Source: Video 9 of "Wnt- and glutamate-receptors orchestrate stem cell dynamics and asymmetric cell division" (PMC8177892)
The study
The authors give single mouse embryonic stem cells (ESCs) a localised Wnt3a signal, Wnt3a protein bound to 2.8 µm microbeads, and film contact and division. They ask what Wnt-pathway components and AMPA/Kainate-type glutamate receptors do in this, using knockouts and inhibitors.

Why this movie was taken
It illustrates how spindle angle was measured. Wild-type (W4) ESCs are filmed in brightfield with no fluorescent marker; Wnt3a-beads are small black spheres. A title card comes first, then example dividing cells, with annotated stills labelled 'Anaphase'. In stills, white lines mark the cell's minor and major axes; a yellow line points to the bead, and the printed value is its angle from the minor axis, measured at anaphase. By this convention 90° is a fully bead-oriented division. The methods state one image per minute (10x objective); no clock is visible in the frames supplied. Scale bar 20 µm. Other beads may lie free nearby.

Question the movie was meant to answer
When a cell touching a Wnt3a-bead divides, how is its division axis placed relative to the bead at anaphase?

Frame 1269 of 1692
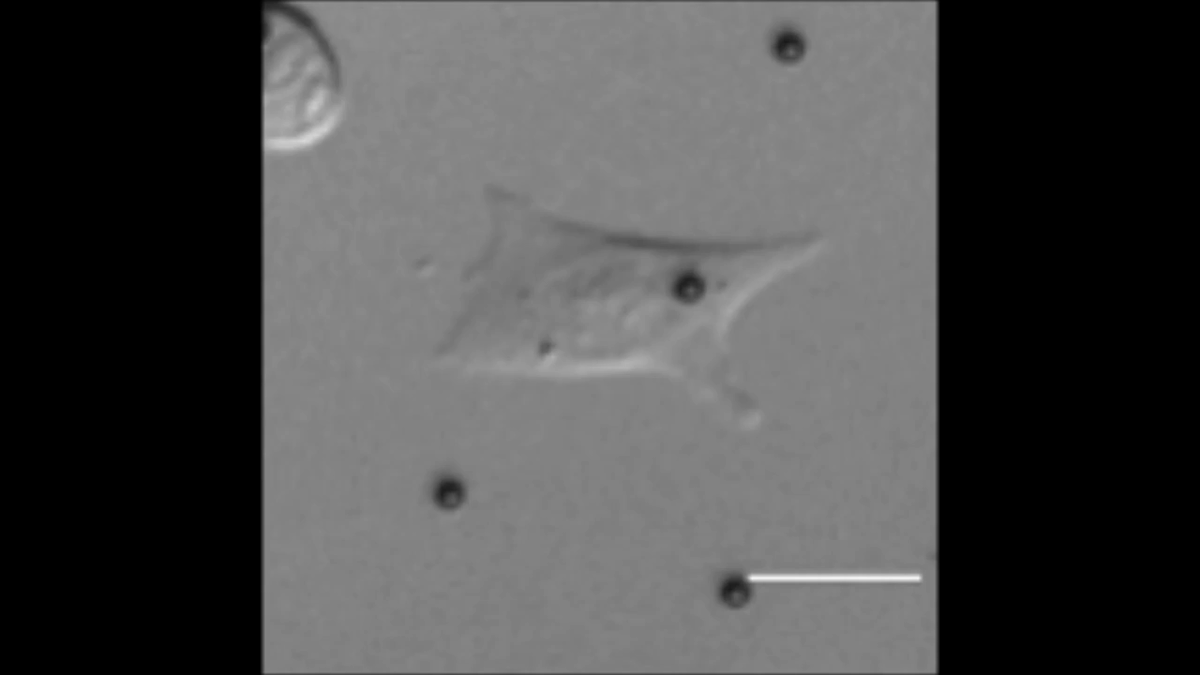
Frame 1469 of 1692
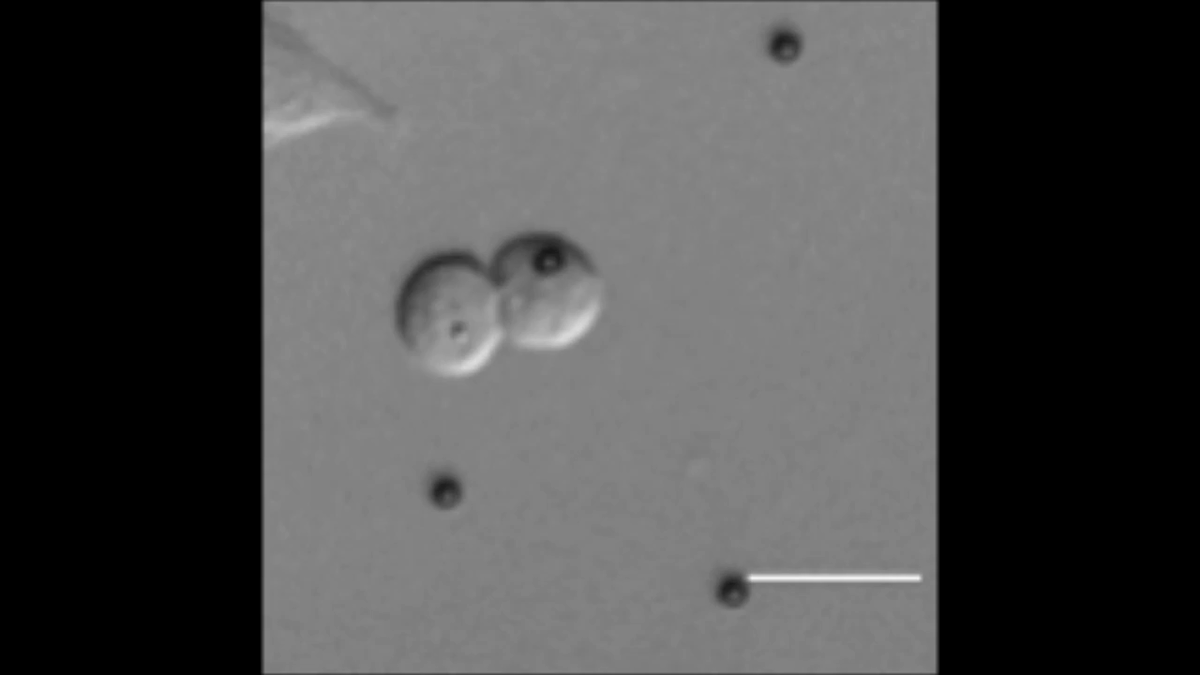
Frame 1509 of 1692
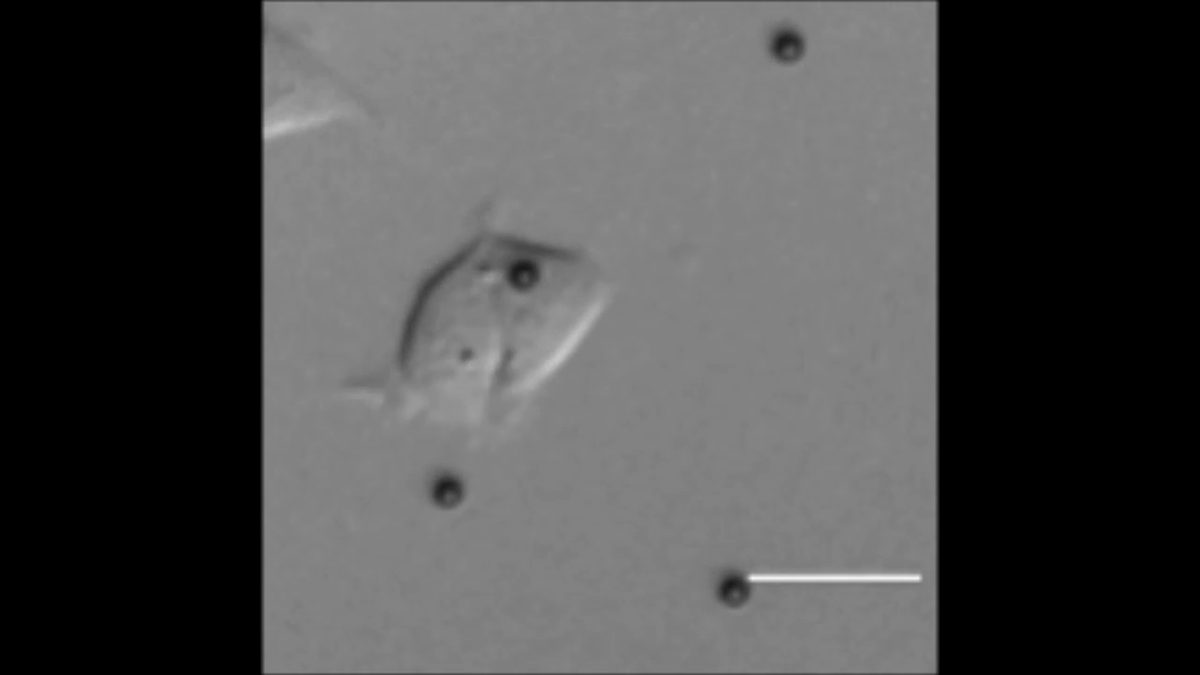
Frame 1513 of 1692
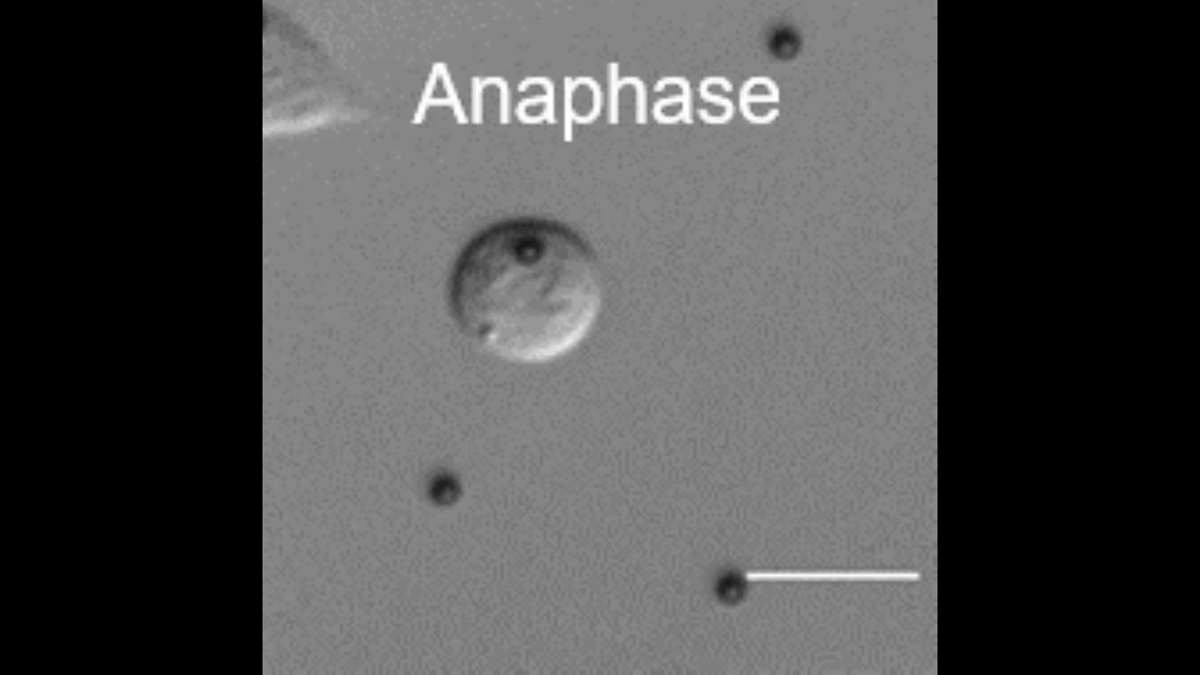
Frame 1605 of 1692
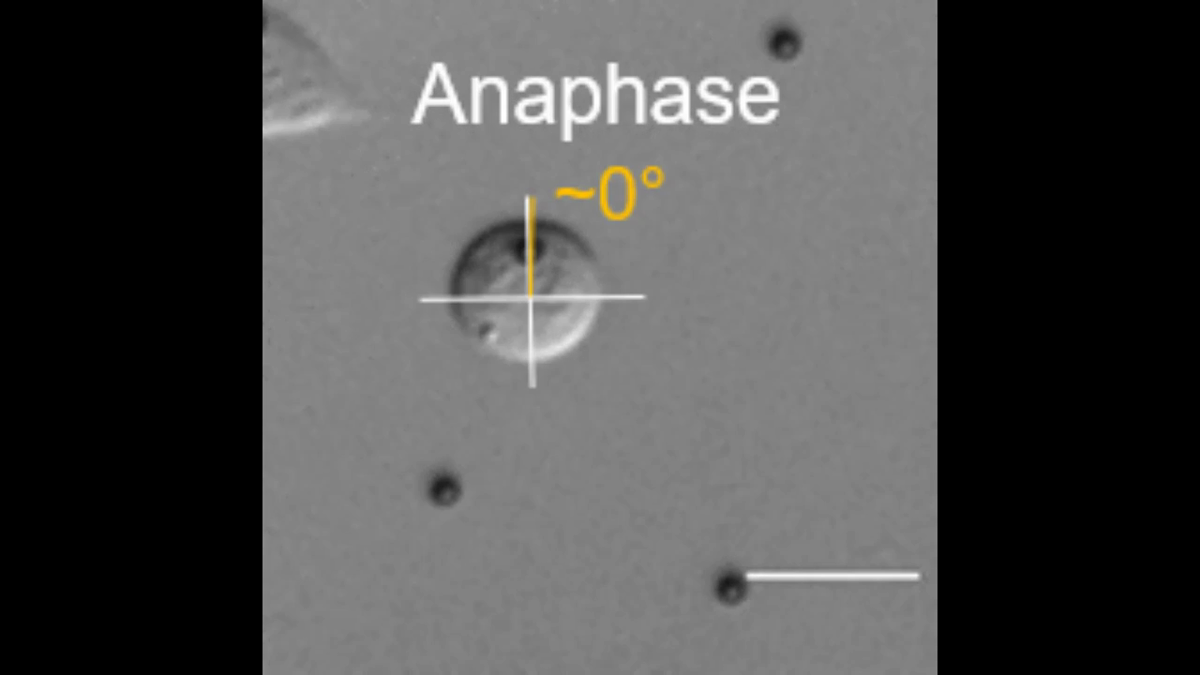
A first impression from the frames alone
A bead level with the division plane goes fully to one daughter, while a granule in the other half keeps its distance from the furrow. Seen in frames: the about 0° still places the bead near the mid-plane, yet at 1468 it sits well inside one daughter. The granule stays about 5 µm from the mid-plane, by eye, before and after. Stretching of the cell should move both outward, in proportion to distance, and move the bead least. Inference: a roll of the cell added to stretching would push the bead outward and cancel the granule's outward shift; local cortical flow on the bead side is another option. One-sided Wnt inheritance can thus be decided after spindle orientation is scored, which the angle measure would not register.

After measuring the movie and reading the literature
Bead beside the furrow shifts into one daughter
In the one filmed stem-cell division scored as '0°' (1 of 1), the signal bead looked level with the division plane at anaphase but sat about 4.5 µm inside one daughter two images later; whether the daughter was decided late, or the flat image simply hid a bead already off the plane, cannot be told.

The two tests this claim needs, three-dimensional bead position at anaphase and a set of side-on divisions, cannot be run on this material. Everything below rests on one cell.

A mouse stem cell divides with a Wnt3a bead that the authors score as about 0°, level with the future cleavage plane. The bead then ends well inside one daughter. That is seen. The authors' still shows the image at frame 1444. Along the division axis the bead lies at +0.5 µm there, +2.7 at 1447 and +4.5 at 1450, while a granule in the other half reads -4.7, -3.8 and -5.0 µm. Pure stretch would give about +0.75 and -6.6. Tracking is secure (scores 0.96-0.98).

The stated meaning, that the daughter was chosen after anaphase, is not shown. The bead centre lay on the winning side in 17 of 17 earlier images, drifting toward the mid-plane without crossing it on the authors' axis. Before division the bead already moved up to 3.0 µm over two images, so about 4 µm is unusual but not far outside. The granule wandered by 3 µm, so its steadiness over three images means little. A 15° error in the axis moves the starting offset to -0.7 or +1.7 µm.

My preferred account is projection, at about 0.45. The bead projects at half the cell radius, so on the surface it would be far above or below mid-height. A 20° tilt would hide a true offset of 3.3 µm and yield the measured +4.5 after flattening and stretch. This has as many unknowns as data. Evidence against it must be stated: bead and granule steps before division were uncorrelated (r = 0.11, p = 0.70), bead contrast showed no trend through the event (uncalibrated), and the bead moved on to +7.5 µm after cleavage. Stripes inside the cell at 1444, if they were chromosomes, would put the bead on the losing side, favouring a true crossing.

Of the two cells with usable tracks, the '90°' cell moved the opposite way, toward its furrow (-5.35 to -3.3 µm). Beads on dividing Dictyostelium also move to the furrow, so a general flow does not explain this cell.

The paper scores a folded anaphase angle and, separately, fate in pairs with a bead on one daughter (Figs 8-11). Figs 4 and 7 and their supplements plot bead position after recruitment, not through division. I found no report of this shift. Division axes that change after anaphase are known from epidermis. What is left is a single example, and a reminder that a flat angle near 0° does not say which daughter gets the bead.

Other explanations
(a) Bead already slightly on the right in 2D, axis or centre imprecisely drawn (about 0.25 on its own): positive in 17 of 17 images; 15° error gives +1.7 µm. Explains who wins, not the full +4.5. (b) Local cortical flow or bead motility poleward (about 0.15): uncorrelated bead and granule steps and bead movement of up to 1.8 µm per image favour independent movement, and the paper plots bead movement on cells (Fig 4I). Against: beads on dividing Dictyostelium always moved to the furrow, and the '90°' cell moved that way. (c) Furrow pushing out a 2.8 µm rigid bead (about 0.1): untested. (d) In-plane spindle turn between 1444 and 1447 (about 0.05): if the stripes were plates, the bead would truly have crossed; oblique shading may create the stripe direction. (e) Tracking or splice artefact: disfavoured; template scores 0.97-0.98 through the event, shift visible by eye.

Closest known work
Nearest opened: PMC8177892 (same movie; anaphase angle and one-sided doublets, no link). PMC12660846 (opened in passages): Wnt3a-beads in HeLa and ESCs; angle scored at the metaphase plate, with x-z sections of spindle tilt; no bead movement through furrowing in passages read. PMC6959978 (opened in passages): epidermal division axes reorient after anaphase, so the anaphase angle need not be final; no bead. PMC6562445 (opened in passages): beads on dividing Dictyostelium always go to the furrow; here the bead leaves it. Openings only: PMC7394549, PMC6803361 (rotational flows in C. elegans), PMC8511096. Left as new: one example of a side-on Wnt bead leaving the projected mid-plane between anaphase and telophase.

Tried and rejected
Threshold-mask watershed gave false furrows before cleavage; only its post-furrow values were used, with ellipse fits before. Darkest-spot bead tracking was biased by shading and replaced by template matching. Round-cell outlines gave no stable axis before 1444 (semi-axes about 79-80 by 76-77 px; direction followed shading), though 1444 gave 176°, close to the authors' line. Stripes as chromatid plates: inconclusive. Bead contrast as depth proxy: uncalibrated, free-bead value unusable. '45°' cell after 922: trackers disagreed, discarded.

